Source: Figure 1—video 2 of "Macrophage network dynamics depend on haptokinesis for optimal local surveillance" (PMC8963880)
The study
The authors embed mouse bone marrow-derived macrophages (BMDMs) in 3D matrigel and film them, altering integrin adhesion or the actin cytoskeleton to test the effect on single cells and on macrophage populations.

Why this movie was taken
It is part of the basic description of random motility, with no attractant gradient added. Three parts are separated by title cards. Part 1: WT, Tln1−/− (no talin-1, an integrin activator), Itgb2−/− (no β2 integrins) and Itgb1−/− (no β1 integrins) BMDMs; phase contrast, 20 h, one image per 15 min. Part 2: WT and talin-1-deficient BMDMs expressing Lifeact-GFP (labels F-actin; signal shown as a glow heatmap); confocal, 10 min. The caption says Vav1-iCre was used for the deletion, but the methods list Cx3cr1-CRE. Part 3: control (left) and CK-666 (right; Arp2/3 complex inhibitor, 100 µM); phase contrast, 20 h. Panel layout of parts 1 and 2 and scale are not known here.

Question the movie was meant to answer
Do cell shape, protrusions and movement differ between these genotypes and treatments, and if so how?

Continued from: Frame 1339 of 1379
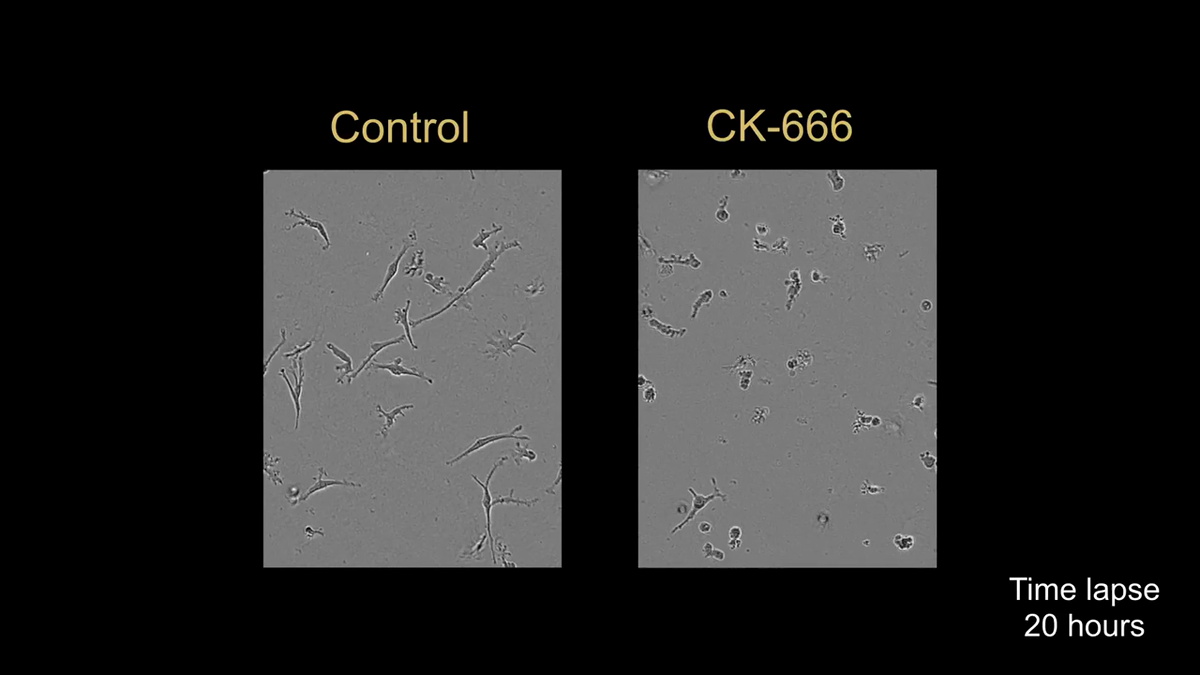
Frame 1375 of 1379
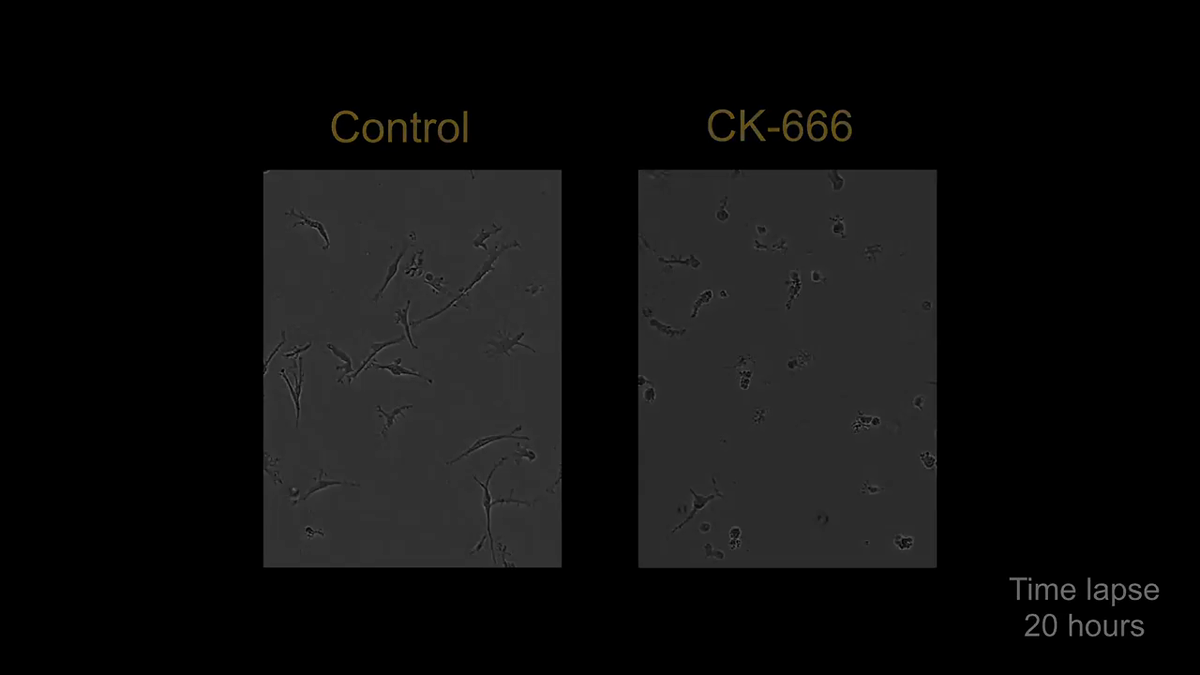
The macrophages do nothing further: both fields hold their last arrangement while the recording fades, so this stillness is not a late arrest. Part 3 ends with most controls stretched or branched, and most CK-666-treated cells compact and knobbed, with a few thick, beaded rods and one branched cell.

The knobs need caution. Knobs on Tln1−/− cells contained F-actin, but at least one began as a dim bulge, and no actin reporter was used here. In other cells, reducing Arp2/3 activity promotes blebs (PMC4072770, PMC7028084). Knobs on treated cells could therefore be blebs, formin-built protrusions or products of residual Arp2/3, and the resemblance to talin-deficient cells need not mean a shared mechanism.

The two defects also differ in movement. Over 4 h, Tln1−/− cells typically shifted only about a tenth of a cell diameter, while treated cells shifted about 0.7, against at least 1.2 in their controls. Across the movie, long-armed shape and travel without an attractant depend on grip, through talin-1 and largely β1 rather than β2 integrins, and are reduced by CK-666, probably through weaker branched-actin push. Talin loss nearly stops displacement; CK-666 slows it.

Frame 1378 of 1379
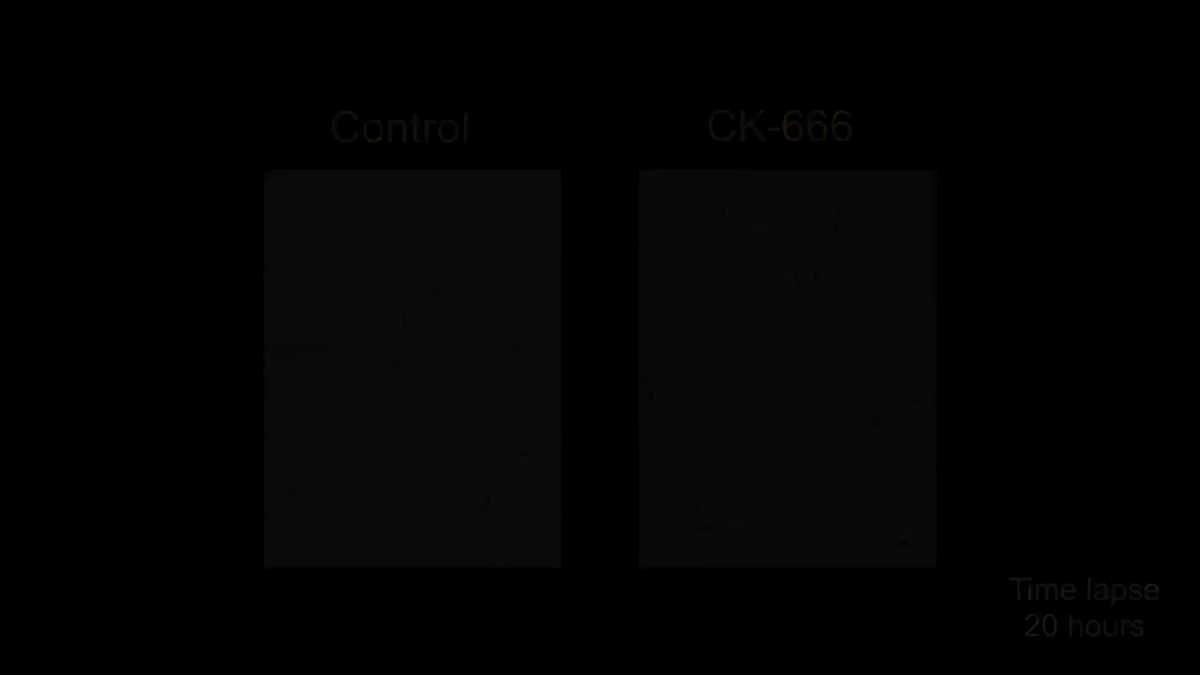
The macrophages do nothing new: the last image of part 3 fades almost to black, so their disappearance is an editing effect, not detachment or death, and no experimental time passes.

The answer to the movie's question therefore rests on what came before. WT and Itgb2−/− cells kept cycling through protrusion, hold and retraction and travelled; most Tln1−/− and Itgb1−/− cells kept active surfaces but gained little ground, and CK-666-treated cells moved at roughly half the control rate. In the same study's C5a gradient recording, Tln1−/−, Itgb1−/− and CK-666-treated cells all elongate and migrate up the gradient. The roundness and stillness here therefore reflect how cells behave without an attractant, not a lost capacity to stretch or move.

Several points stay open. Phase contrast and three Lifeact-GFP cells show no traction force or adhesion sites, so failed anchorage after talin loss is an inference. CK-666 may leave much of macrophage Arp2/3 active, since complexes with ArpC1B resist it (PMC11316031); CK-869 or deletion of an Arp2/3 subunit would test the push more cleanly. Tracking more cells would show whether the slower populations contain a uniform defect or a few escaping cells.

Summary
Without an attractant, macrophages in matrigel move by coupling two processes: actin pushes processes out, and integrins, probably switched on by talin-1, hold them while the body follows. In part 1 (20 h, frames 85–364), WT and Itgb2−/− cells began elongated or branched, repeatedly extended and withdrew processes, and travelled several body lengths. Most Tln1−/− and Itgb1−/− cells stayed round with short protrusions: after 6 h, 79% and 68% of the area they had covered was still occupied, against 25–29% in WT and Itgb2−/−. A few stretched or shifted, usually briefly. In part 2 (10 min, then replayed, frames 577–853), the WT cell concentrated F-actin at the tips of long, lasting branches. Two Tln1−/− cells kept rearranging F-actin in knobs and clumps near the body; at least one knob began as a dim bulge that filled with F-actin within about a minute, as a bleb would. In part 3 (20 h, frames 1066–1339), controls kept reshaping and relocating. Most CK-666-treated cells were already round at the start and moved at about half the control rate, but some stretched, collapsed and stretched again. Failed anchorage after talin loss is inferred, since no adhesions or forces were imaged.

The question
Yes, shape, protrusions and movement differ, and the movie shows this clearly for the main contrasts. Frames 85–364 show long-armed, motile WT and Itgb2−/− cells against mostly compact, slow Tln1−/− and Itgb1−/− cells, so β1 rather than β2 integrins match the talin phenotype. Frames 577–853 show that Tln1−/− cells still assemble F-actin but not lasting arms; with three cells, this is suggestive. Frames 1066–1339 show fewer elongated cells (about a quarter with irregular outlines at the start, against two thirds of controls) and less travel with CK-666. The two defects are not equal: over 4 h, treated cells shifted about 0.7 cell diameter, controls at least 1.2, and Tln1−/− cells about 0.1. The mechanism is answered only partly: few cells per field, no adhesion or force readout, no actin label under CK-666, and a drug that may leave much of macrophage Arp2/3 active.

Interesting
1. Some CK-666-treated cells build slender arms and draw their bodies toward a nearly fixed tip (frames 1138–1201, and again in cells entering from the edges after 1220). Integrin-anchored formin filaments could do this, but so could active Arp2/3: CK-666 did not block branching by ArpC1B complexes and left macrophage shape and speed unchanged in culture wells (PMC11316031). The arms are clear; the cause is uncertain. Compare CK-666, CK-869 and deletion of an Arp2/3 subunit in the same gel, with and without a formin inhibitor.

2. Treated cells become more active late, with more knobbed or rod-like shapes (frames 1201–1339), but control cells speed up in about the same proportion. Recovery after embedding therefore fits better than formin compensation or fading drug, though neither is excluded. I am fairly sure of the shared rise. Replenish the drug midway, compare the inactive analogue CK-689, and vary the delay before filming.

3. Tln1−/− knobs and clumps often show rims around dimmer centres (frames 709–727 and 835–853), and one dim bulge preceded a filled knob (frames 619–631). Blebs rebuilding a cortex would explain the round cell best; ruffles or macropinocytic cups could explain the clumps on the other. Confidence is moderate for the bulge and low for the rest, from two cells. Fast membrane and F-actin imaging with myosin II inhibition would test blebbing, and fluorescent dextran uptake would test cups.

